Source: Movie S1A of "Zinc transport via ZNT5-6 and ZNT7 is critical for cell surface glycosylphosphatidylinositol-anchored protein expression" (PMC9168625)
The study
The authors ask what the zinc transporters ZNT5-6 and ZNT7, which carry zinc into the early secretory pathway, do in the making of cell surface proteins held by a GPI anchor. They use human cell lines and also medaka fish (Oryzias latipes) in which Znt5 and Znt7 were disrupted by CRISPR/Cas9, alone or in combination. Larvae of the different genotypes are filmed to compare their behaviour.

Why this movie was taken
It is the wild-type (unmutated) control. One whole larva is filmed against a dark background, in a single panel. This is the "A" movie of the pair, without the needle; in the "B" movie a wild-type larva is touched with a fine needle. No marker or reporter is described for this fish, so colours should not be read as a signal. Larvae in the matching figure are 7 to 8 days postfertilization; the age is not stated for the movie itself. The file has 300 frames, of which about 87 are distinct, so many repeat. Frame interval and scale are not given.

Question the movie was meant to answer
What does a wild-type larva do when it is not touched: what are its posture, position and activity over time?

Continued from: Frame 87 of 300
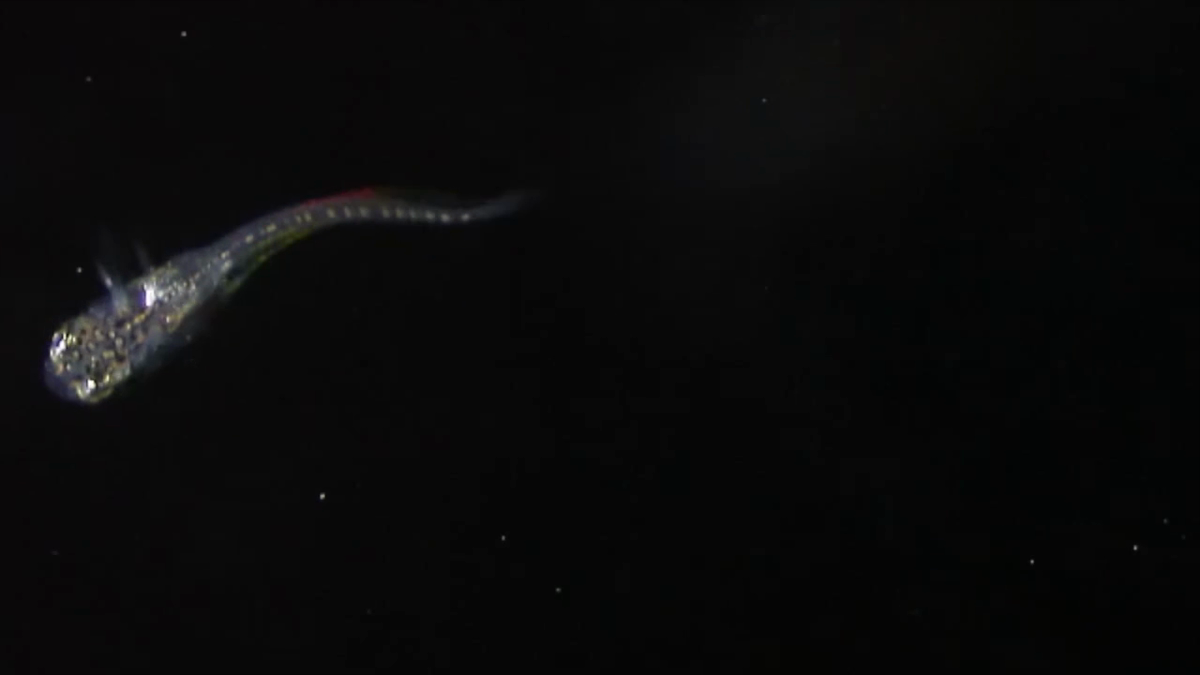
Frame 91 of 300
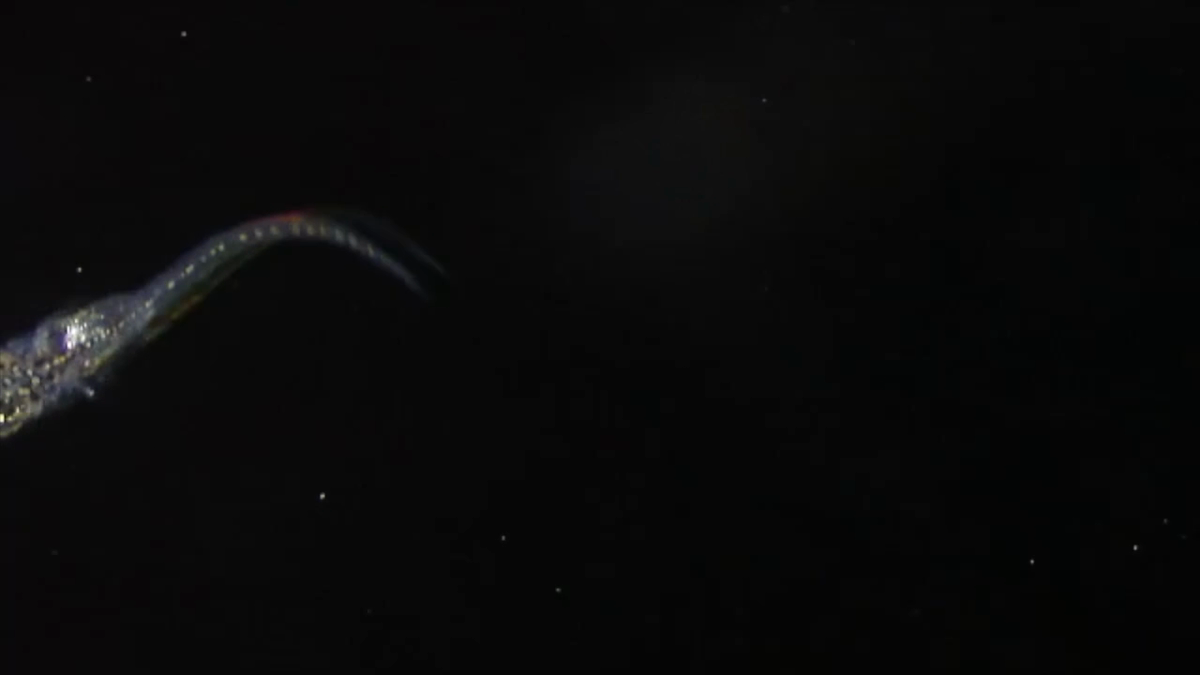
The larva speeds up along its new heading, now powered mainly by its tail. It advances about 15% of body length, up from 9%, with almost no rotation. The rear tail swings from its slight right curve into a deep left hook, so left-side muscle there has probably taken over from the right. Opposite sweeps following the turn fit left-right alternation by spinal circuits. The hook's crest lies only slightly farther back along the body, giving weak support for a tailward wave. The paired lines at the tail tip were also there while the tail hung still, so they are probably the margins of the translucent tail fin.

The right pectoral fin folds against the body, while only a short part of the left projects. Zebrafish larvae hold their fins against the body during fast, tail-driven swimming (PMC4097112), and this may be a partial version. The heading holds without the right fin extended, so that fin is not needed to steady it now.

The front of the tail exposes more of its left flank, perhaps a slight roll or twist. The back still faces us, so the larva remains upright as its snout leaves view.

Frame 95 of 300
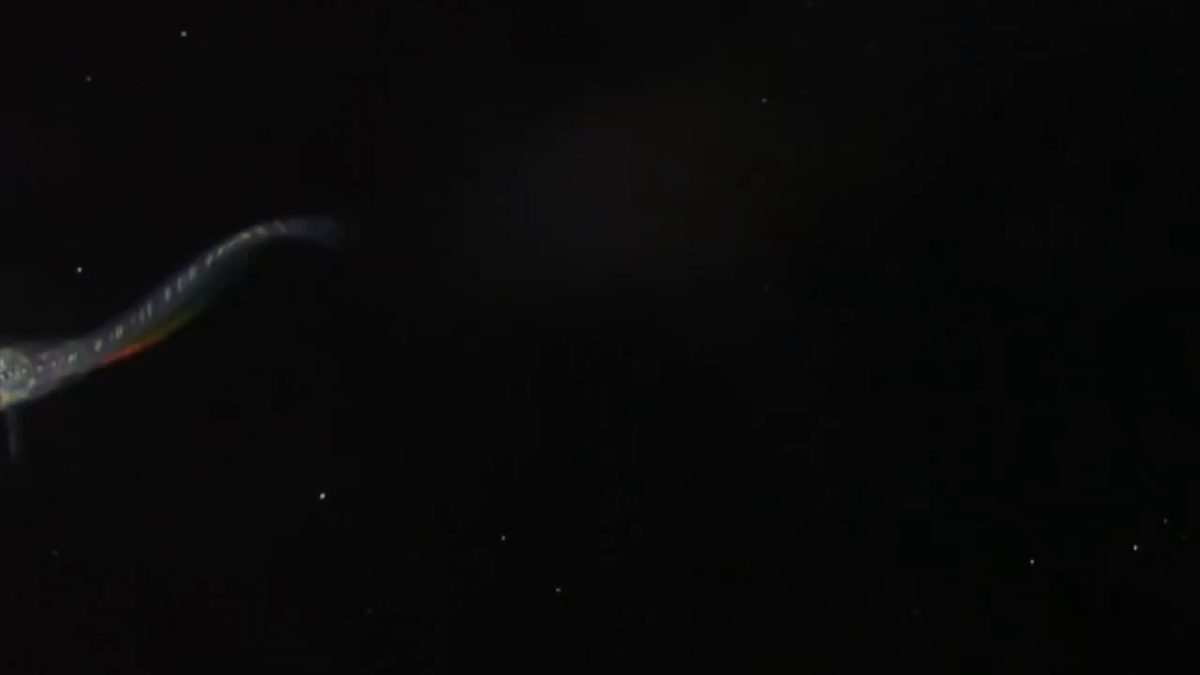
The larva keeps swimming along, probably in the opposite half of the tail beat, with right-side muscle just behind the abdomen now shortening as the left relaxes. A new right-concave bend appears there while the left bend survives only near the tail tip, well behind its former place on the body. The two opposite bends in series strengthen the case for a tailward-travelling wave over my previous weak evidence, although a missed beat remains possible. The body advances about as far as over the previous interval, so the burst has not visibly slowed.

The trunk also swings right by roughly 25°. This could be the side-to-side yaw of a tail stroke or a corrective turn; the head is out of view. The left pectoral fin stands out again, so any tucking was brief. More left flank shows along the tail, extending the earlier roll or twist, yet the midline spots still face us, so the larva has not rolled over.

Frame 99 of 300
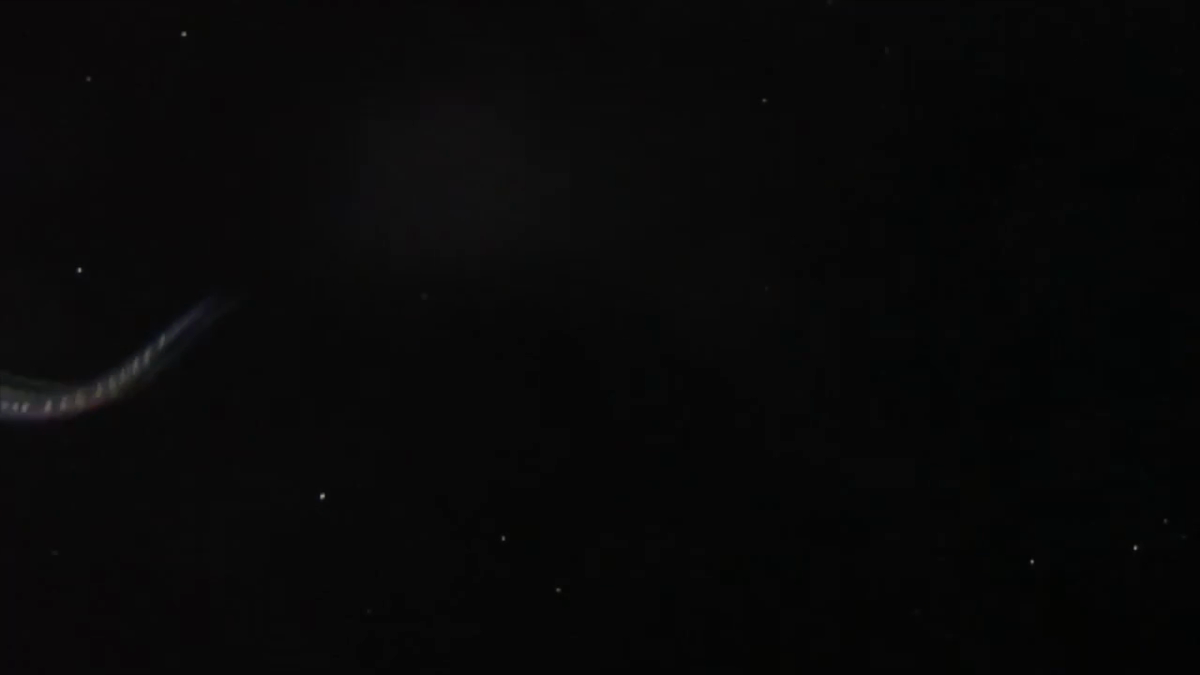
The larva swims on and is leaving view, and its tail now gives the clearest evidence so far for a bending wave travelling tailward. The right-concave bend that began just behind the abdomen now lies well back in the tail, roughly a third closer to the tip, while the left bend has left the tip, which is nearly straight. Along the direction of travel, the bend stays almost fixed in the water as the body slides forward through it, as expected when successive muscle segments contract in turn and push against the water. A missed beat is now less likely, though not excluded.

The tail tip advances by perhaps a fifth of body length, so the burst has not visibly slowed. More right flank shows in the front of the visible tail, while the rear still exposes some left, suggesting a twist along the body that has partly reversed rather than a steady roll. With the head, abdomen and fins out of view, whole-body balance and fin use can no longer be judged.

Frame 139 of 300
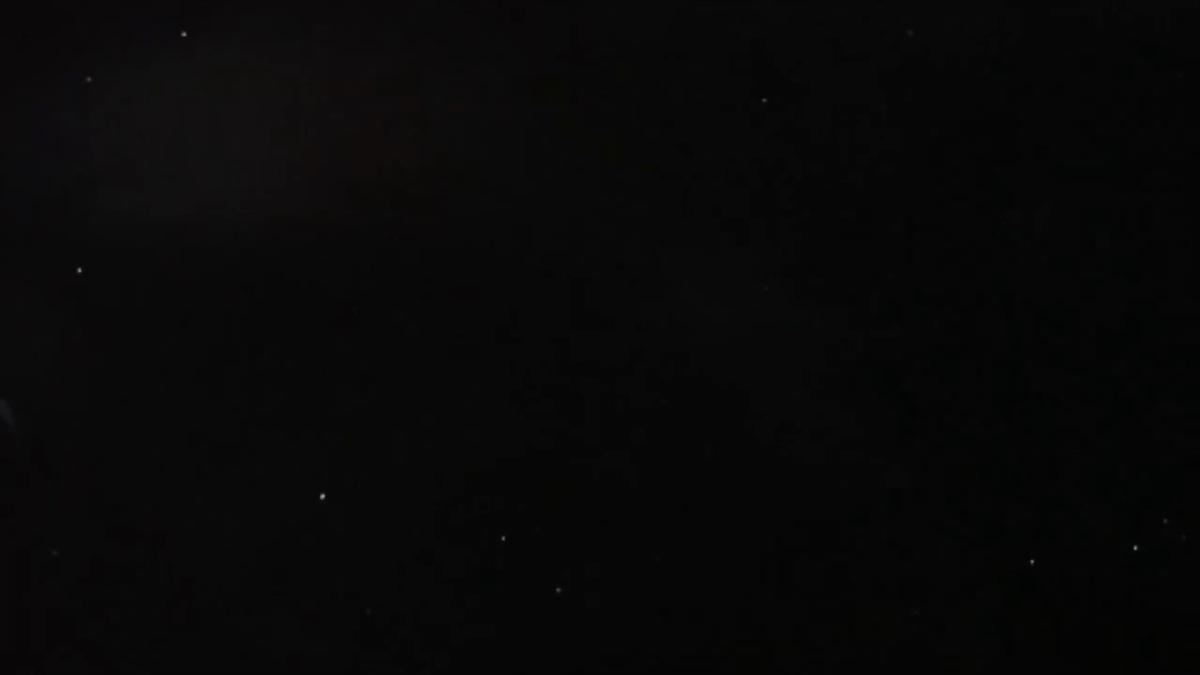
The larva swims almost completely out of view, and its burst probably gives way to slower, intermittent movement. The tail first sweeps from the right-concave bend through nearly straight into a strong leftward hook, so left-side muscle has probably taken over from the right, continuing the alternation seen since the turn. As the hook relaxes, the body moves forward and only one or two midline spots remain visible. These spots then barely shift over several successive views although the tail straightens and bends left again, so the larva is probably hovering or coasting with weak tail strokes. It then edges forward until all but a sliver leaves view.

A faint second edge follows the tail's right side even during the near-pause, as expected for the margin of the translucent fin or tail tissue. With the head and trunk hidden, posture, fin use and any touch or disturbance ahead of the tail cannot be judged.

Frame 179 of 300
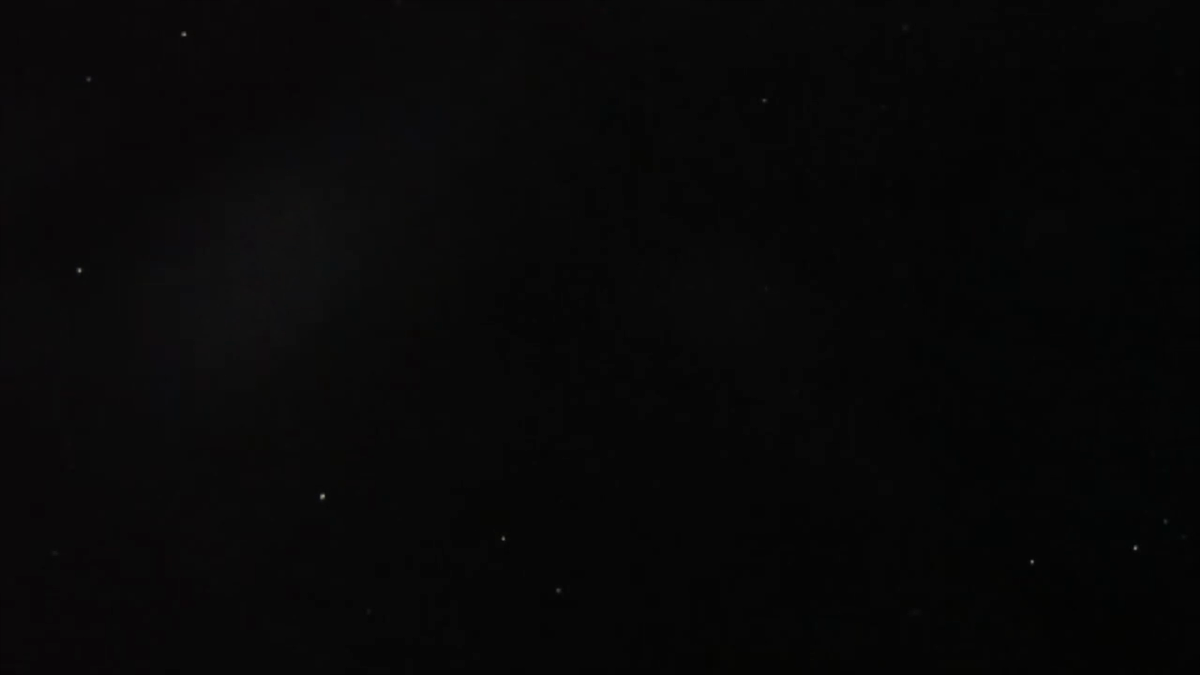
The larva lingers just beyond the view with its tail still beating gently, then moves away completely. Only the tail tip can be followed. It swings out of its leftward curve to nearly straight, dips left, straightens partly and dips left once more before disappearing. Throughout, it gains almost no ground, so these are probably small, low-force alternations of left and right tail muscle used to hover or trim position. This supports the earlier suggestion that the burst gave way to slower movement, although drift and water drag could contribute and beats may fall between views.

Two pale edges spread from the tip and swing together, as expected for the margins of the translucent tail fin.

A diffuse glow helps to follow the larva after it has gone. It has kept step with the larva's swim, hover and exit, so it is probably an out-of-focus reflection of the animal. Just after the tail vanishes, the glow jumps by about a third of a body length toward the larva's left. The larva has therefore probably swum or turned off to that side rather than come to rest. The empty field says nothing about posture.

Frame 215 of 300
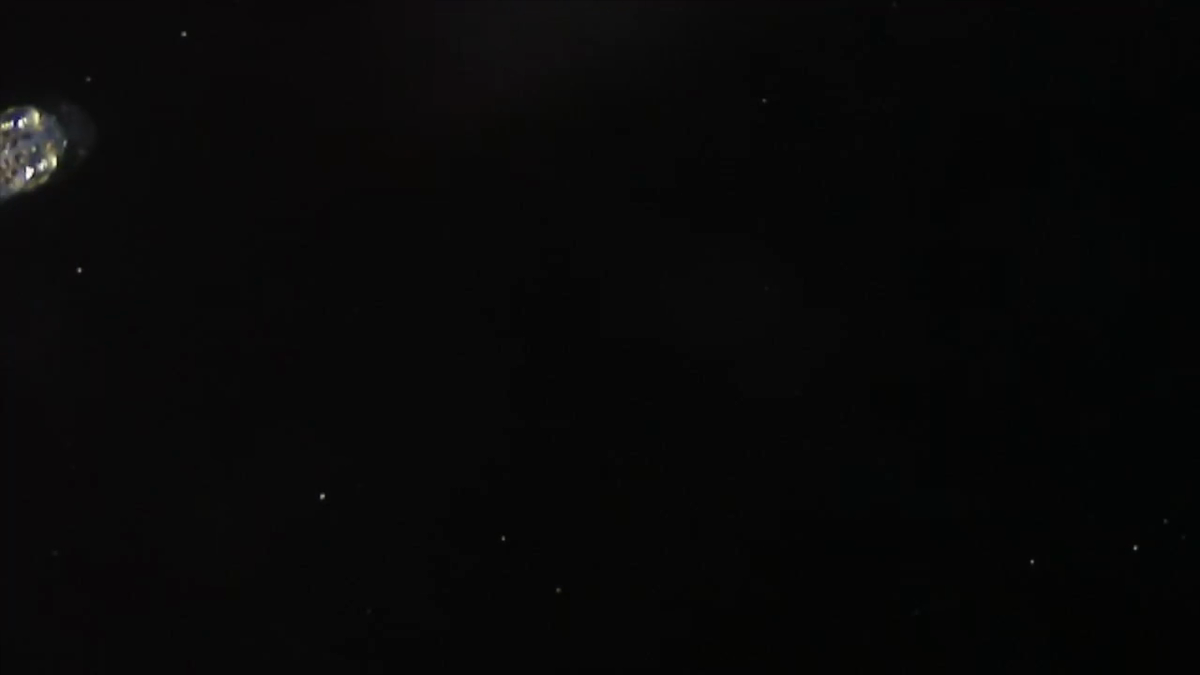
The larva is active again and returns to view head first, so its disappearance was not a lasting rest. A translucent, rounded margin enters first, followed by paired bright patches with dense reflective and dark spots between them, the same pattern that covered the eyes and head earlier. The spots are probably leucophores beside darker melanophores. The leading sheet is probably snout tissue or a reflection of the head.

The larva advances by only about 3-4% of body length per refreshed view, with no sudden lunge, so it is swimming slowly rather than bursting. Because it left head first and now faces back into the field, it must have turned around out of view. The diffuse glow that followed its earlier path swings across and forward just before the head appears, which fits that turn.

No needle is visible, so the return looks spontaneous. With only the head in view, its back seems to face us, but trunk posture and fin use cannot yet be judged.

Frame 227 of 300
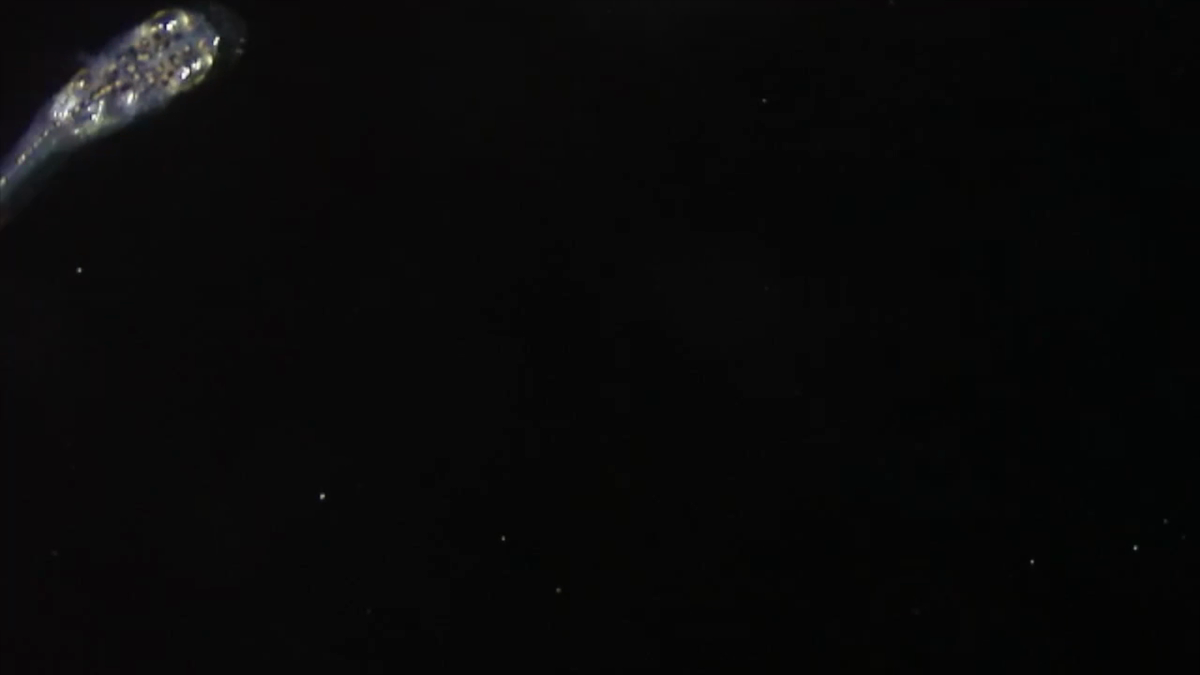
The larva swims farther in head first: both sides of the head carry bright, reflective patches, the eyes probably among them, and the midline row of spots follows. The translucent sheet still leads by the same margin, as expected for snout tissue or a reflection of the head.

It advances slowly at first, with the right pectoral fin spread and slanting back. It then moves about twice as far in the next step, from about 9% to 17% of body length, swinging about 6° left as that fin folds and the tail base shows a right-concave bend. Right-side muscle there is probably shortening, shifting the drive from fins to tail or simply strengthening the tail beat, as on the earlier departure. Equal spacing between the refreshed views makes the speed-up probably real.

The back still faces us, with slightly more right flank exposed along the tail, so the larva has kept upright control.

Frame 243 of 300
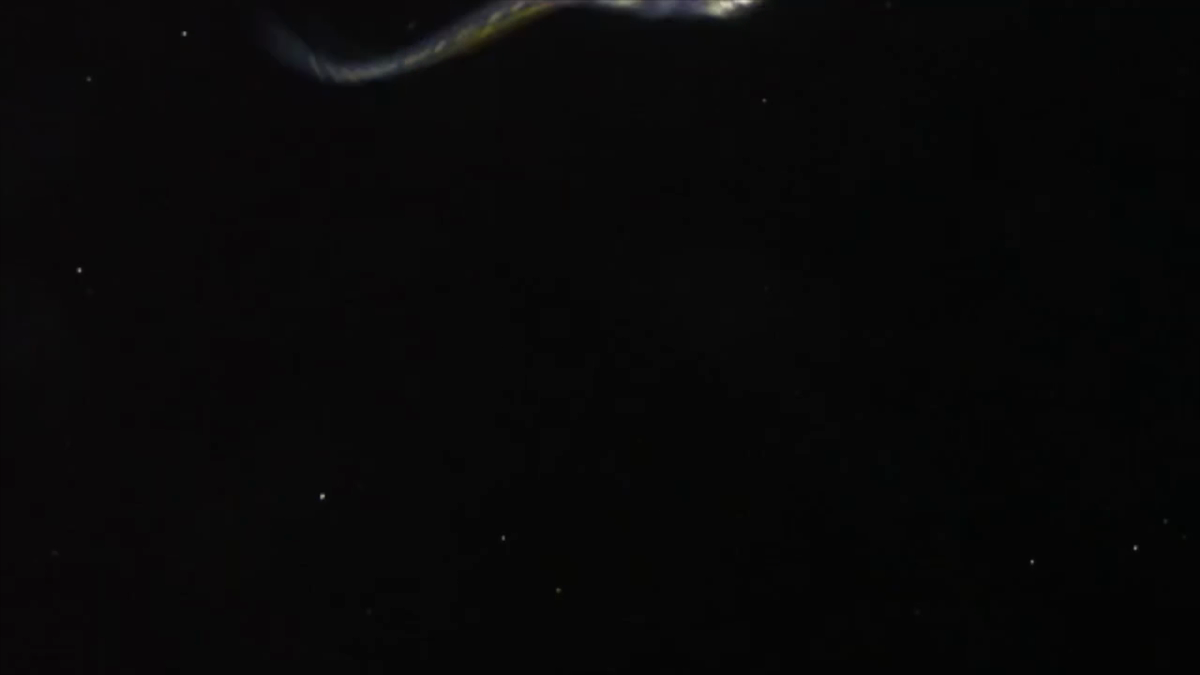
The larva bends right while swimming, then bursts along its new heading, still with no needle visible. The head turns about 30° right as a right-concave bend sits just behind the abdomen. Right-side muscle is probably shortening there, first steering the body and then forming part of the swimming stroke.

The rear tail meanwhile curls into a deep left hook, so left-side muscle is probably active farther back. This hook lies only slightly farther tailward by the end, giving weak support for a travelling wave.

Forward steps first shrink from about a fifth to a tenth of body length, then jump to roughly half as the hook is deepest. The steps are equally spaced and the midline spots smear in the last one, so this is probably real acceleration and the fastest swimming so far, unless the recording dropped images. A startle cannot be excluded, but no trigger is visible.

Those spots lie toward the tail's right-flank-exposing, left edge, so the lean seen in earlier swimming returns although the larva now faces nearly the opposite way. The larva stays upright until its head leaves view.

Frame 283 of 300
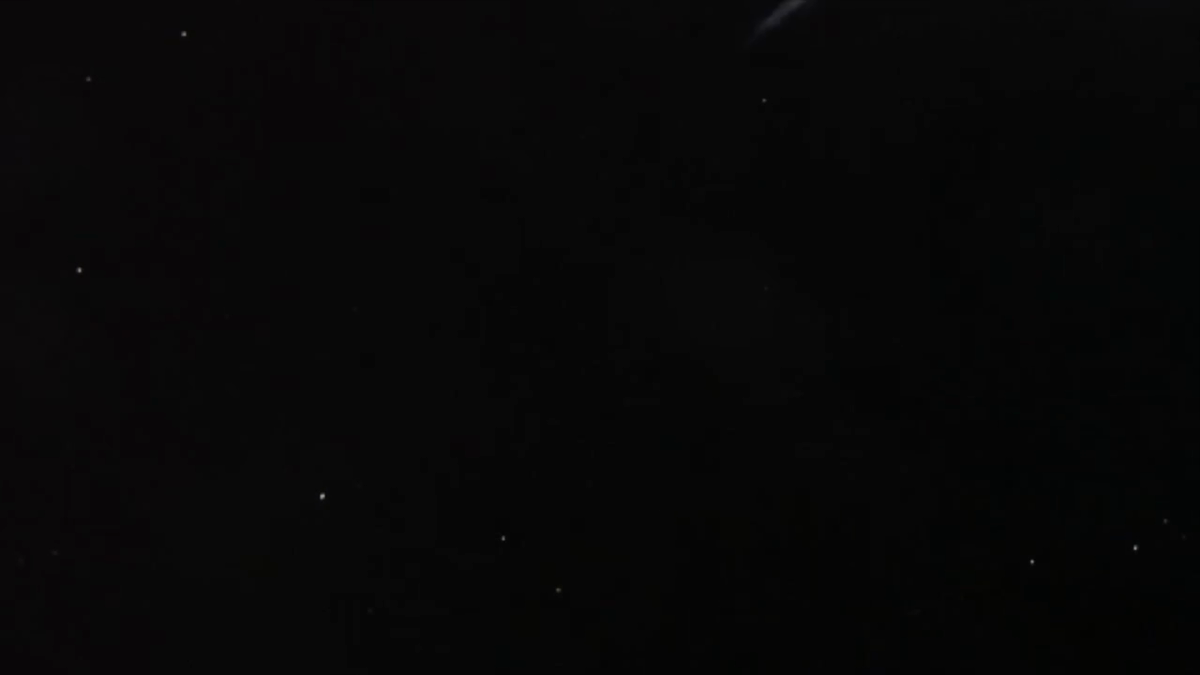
The larva drives itself out of view with further tail strokes, then slows just beyond the edge while its tail keeps beating. The rear tail leaves its deep left hook and its tip points to the right side, so right-side muscle has probably taken over there, though recoil and drag could help. The bright trunk patches move on by about as much as the tail tip, so the body truly advances and the burst continues for another step.

The tail then alternates between two positions several times. In one, its tip dips into view on the right side; in the other, the tip is hidden and at most a shallow rounded flank shows at the edge, probably the outer side of a left bend. These repeated swings are probably left-right alternation of tail muscle, although the views are too sparse to give the true beat rate.

The tip gains about a quarter of body length between its first two appearances, but only about 5-6% between the later ones. The burst has therefore probably given way to slow, tail-driven swimming, much like the first departure. Larval activity still looks spontaneous and intermittent, but posture, fin use and any disturbance near the hidden head cannot be judged.

